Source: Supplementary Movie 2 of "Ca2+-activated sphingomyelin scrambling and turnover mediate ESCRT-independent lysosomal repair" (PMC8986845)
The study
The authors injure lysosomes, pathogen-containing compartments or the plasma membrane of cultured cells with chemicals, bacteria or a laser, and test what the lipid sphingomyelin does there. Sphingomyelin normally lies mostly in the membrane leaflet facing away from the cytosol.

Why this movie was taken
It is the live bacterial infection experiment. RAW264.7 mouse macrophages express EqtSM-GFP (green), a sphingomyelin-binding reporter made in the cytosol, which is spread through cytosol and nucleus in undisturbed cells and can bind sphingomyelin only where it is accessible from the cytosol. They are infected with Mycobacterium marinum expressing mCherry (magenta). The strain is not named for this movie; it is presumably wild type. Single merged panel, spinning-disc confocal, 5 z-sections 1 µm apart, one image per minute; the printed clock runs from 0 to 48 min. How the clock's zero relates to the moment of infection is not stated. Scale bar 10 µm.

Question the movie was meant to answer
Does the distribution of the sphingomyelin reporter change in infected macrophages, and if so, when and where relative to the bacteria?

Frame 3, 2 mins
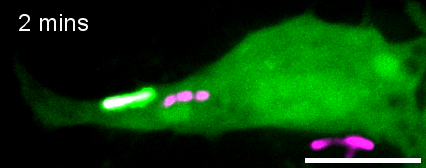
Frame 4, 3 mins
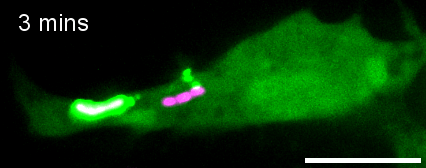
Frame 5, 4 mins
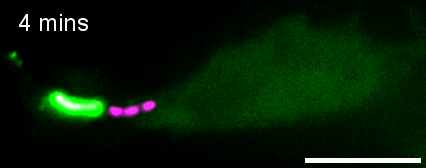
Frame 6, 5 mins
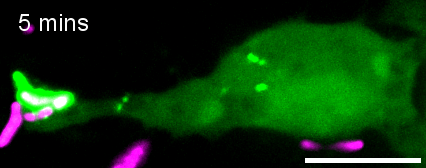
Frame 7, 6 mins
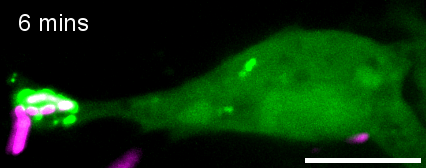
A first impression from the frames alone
Sphingomyelin-exposing membrane is lost from one rod end first and collects as a mass at the other pole. Seen: EqtSM appears along the whole rod between 1 and 2 min and forms a full sleeve at 3-5 min. At 7 min the sleeve is lopsided, and by 8-9 min the cell-body half is bare while the label is compacted at the tip-facing end. The mass still touches that same end at 11-12 min, although rod and beads have rearranged. Inference: damage may be global, but membrane removal is polarised, as if the vacuole opened at one end and recoiled toward a tether or an adhesive or secreting bacterial pole. The end that keeps the remnant faces away from the cell body, so simple pulling toward the cell centre does not explain the first step. The rod sliding out of a collapsed vacuole, or local host retrieval, remains possible.

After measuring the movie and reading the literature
A bacterium's damaged coat comes off lengthwise
In one filmed event, a bacterium inside a macrophage is suddenly sleeved by damaged host membrane, the label is lost first from the end nearer the cell body, and the leftover clump stays near the other end for a few minutes while the bacterium moves away.

A mycobacterium inside a macrophage sits in a vacuole. When that vacuole is injured, sphingomyelin from its inner face becomes accessible to the cytosol and the reporter lights the vacuole up. In this movie one rod has no visible sleeve at 1 min and is completely sleeved at 2 min. The first reader noticed that the sleeve is not lost evenly.

That is right for the one event that can be followed (1 of 1). What would establish the cause, a vacuole-membrane marker, pole markers and inhibitors, is absent, so the mechanism is untested.

All four quarters of the rod are saturated until 6 min. At 7 and 8 min the tip-facing half reads 237-251 and the inner half 111-185. At 9 min the rod is almost bare and the label sits just beyond its tip-facing end, where it remains at 11 min. Shifting the hand-drawn axis 199 times never reverses the asymmetry at 7-11 min, and the rod's brighter mCherry half faces the tip throughout, so it has not flipped.

Some measurements go against the wording. 'Collects' is not shown: the largest labelled object falls from 1272 px at 5 min to about 330 px at 9-13 min and fragments scatter. At 7 min the innermost quarter is brighter than the third, possibly from an overlapping neighbour. And 'at the pole' holds only briefly: from 8 to 11 min the rod's end moves about 1.7 um inward while remnant and process edge stay roughly put; the remnant overlaps a neighbouring bacterium and breaks up at 13-15 min. That fits a bacterium leaving a cast-off membrane better than a membrane tethered to a pole. The inner half is bare before the rod's end moves, so some retraction or stripping precedes the slide.

The best account is one-sided uncoating of a ruptured vacuole followed by separation. Piecemeal vesicle retrieval is the main rival and may contribute. An ESX-1-rich pole is possible, because Esx-1 is mostly unipolar, but nothing here marks a pole.

It does not repeat in the Salmonella movie (0 of 1). A bead-shaped neighbour has label at its inner end for one frame, the other side in cell terms.

The paper uses the movie only to show recruitment and plots co-localisation at 2 h (Fig. 1e,f). The nearest known result is shedding of a sphingomyelin-reporter coat by Shigella; dynein-driven unpeeling and M. tuberculosis leaving LC3 membranes are related. What is left as new is the lengthwise order in one mycobacterial event: a new case of a known kind, and modest until many events are scored.

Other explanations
(a) Fragmentation and vesicle retrieval along the sleeve, finishing later at the tip (about 24%). For: falling labelled area, small puncta along the rod, puncta in the cell body at 5-9 min, label left at the inner tip at 7 min. Against: a compact remnant of about 330 px persists for 5 min while the inner half is empty. It may act together with the best explanation.
(b) A special (new or ESX-1-active) bacterial pole holds the membrane (about 7%). For: Esx-1 is mostly unipolar in M. marinum. Against: the remnant comes off the pole, overlaps a neighbouring bacterium's bead and breaks up while the rod stays bare; the neighbour's one-frame patch is on the other side. Pole age unknown.
(c) Loss of accessible sphingomyelin (flipping back or hydrolysis) on membrane still in place (about 6%). For: the paper shows sphingomyelin turnover in lysosome repair. Against: the geometry changes, with a mass off the rod and fragments. Not excluded without a membrane marker.
(d) Projection, focus or overlap artefact (about 3%). For: five z-planes, three touching bacteria at 5-7 min. Against: the same side stays brighter from 7 to 11 min in every axis trial, and the rod stays in focus.

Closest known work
Nearest: PMC7416114 (opened): in live Shigella infection the sphingomyelin-reporter (lysenin) coat is 'ultimately shed by the bacterium' (Video S2). Same: sphingomyelin-reporter coat, then shedding. Differs: other bacterium, no end-first order found in the passages read; the video was not viewable. Left as new: the lengthwise order and the lingering remnant, in one M. marinum event.
PMC10844605 (opened): microtubules and dynein pull damaged vacuole remnants off Shigella ('unpeeling', 'uncoating'), galectin-3 marked. Same: remnants separate from the bacterium. Differs: outward pulling along microtubules in epithelial cells; here the remnant stays and the rod moves.
PMC7710011 (opened): some live-imaged M. tuberculosis become briefly LC3B-positive and then move away from those membranes. Same: a mycobacterium leaving labelled membrane behind. Differs: autophagic marker, 3-5 min frames.
PMC2673685 (opened): M. marinum leaves phagosomes before 3.5 h, with shed cell wall and host membrane networks beside it; not the live order.
PMC6329560 (opened): fixed Dictyostelium; Vps32 nearer the vacuole-membrane remnants, ubiquitin and Atg8 mainly on bacterial poles exposed to the cytosol: an end state of partial uncovering.
PMC2628743 (opened): Esx-1 active at poles, mainly new ones; basis for rival b, not about membrane loss.
PMC13712727 (opened): lysenin on M. marinum vacuoles as early damage, scored as percentages. PMC10653851 (opened), PMC12757022 (opened; no match for the words tried) and PMC4868309 (opened): nothing on polarised loss in the passages read.

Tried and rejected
Colour bleed-through: extracellular rods are faint in green, far below the sleeve, so it does not create it; it does spoil the process-edge measure at 5 and 7 min (x=0), which were not used. Rod flipping: rejected by the persistent mCherry gradient. Hand-placed axes: tested by random shifts. Repeated frames: none among frames 3-19 (mean absolute differences 8-30). Saturation: limits claims before 7 min. Second event in the right-hand cell (from about 35 min): seen only at the frame edge, unusable. Bead chain as a second polar case: one frame only, no sleeve phase seen. Repeat in Salmonella: not seen.

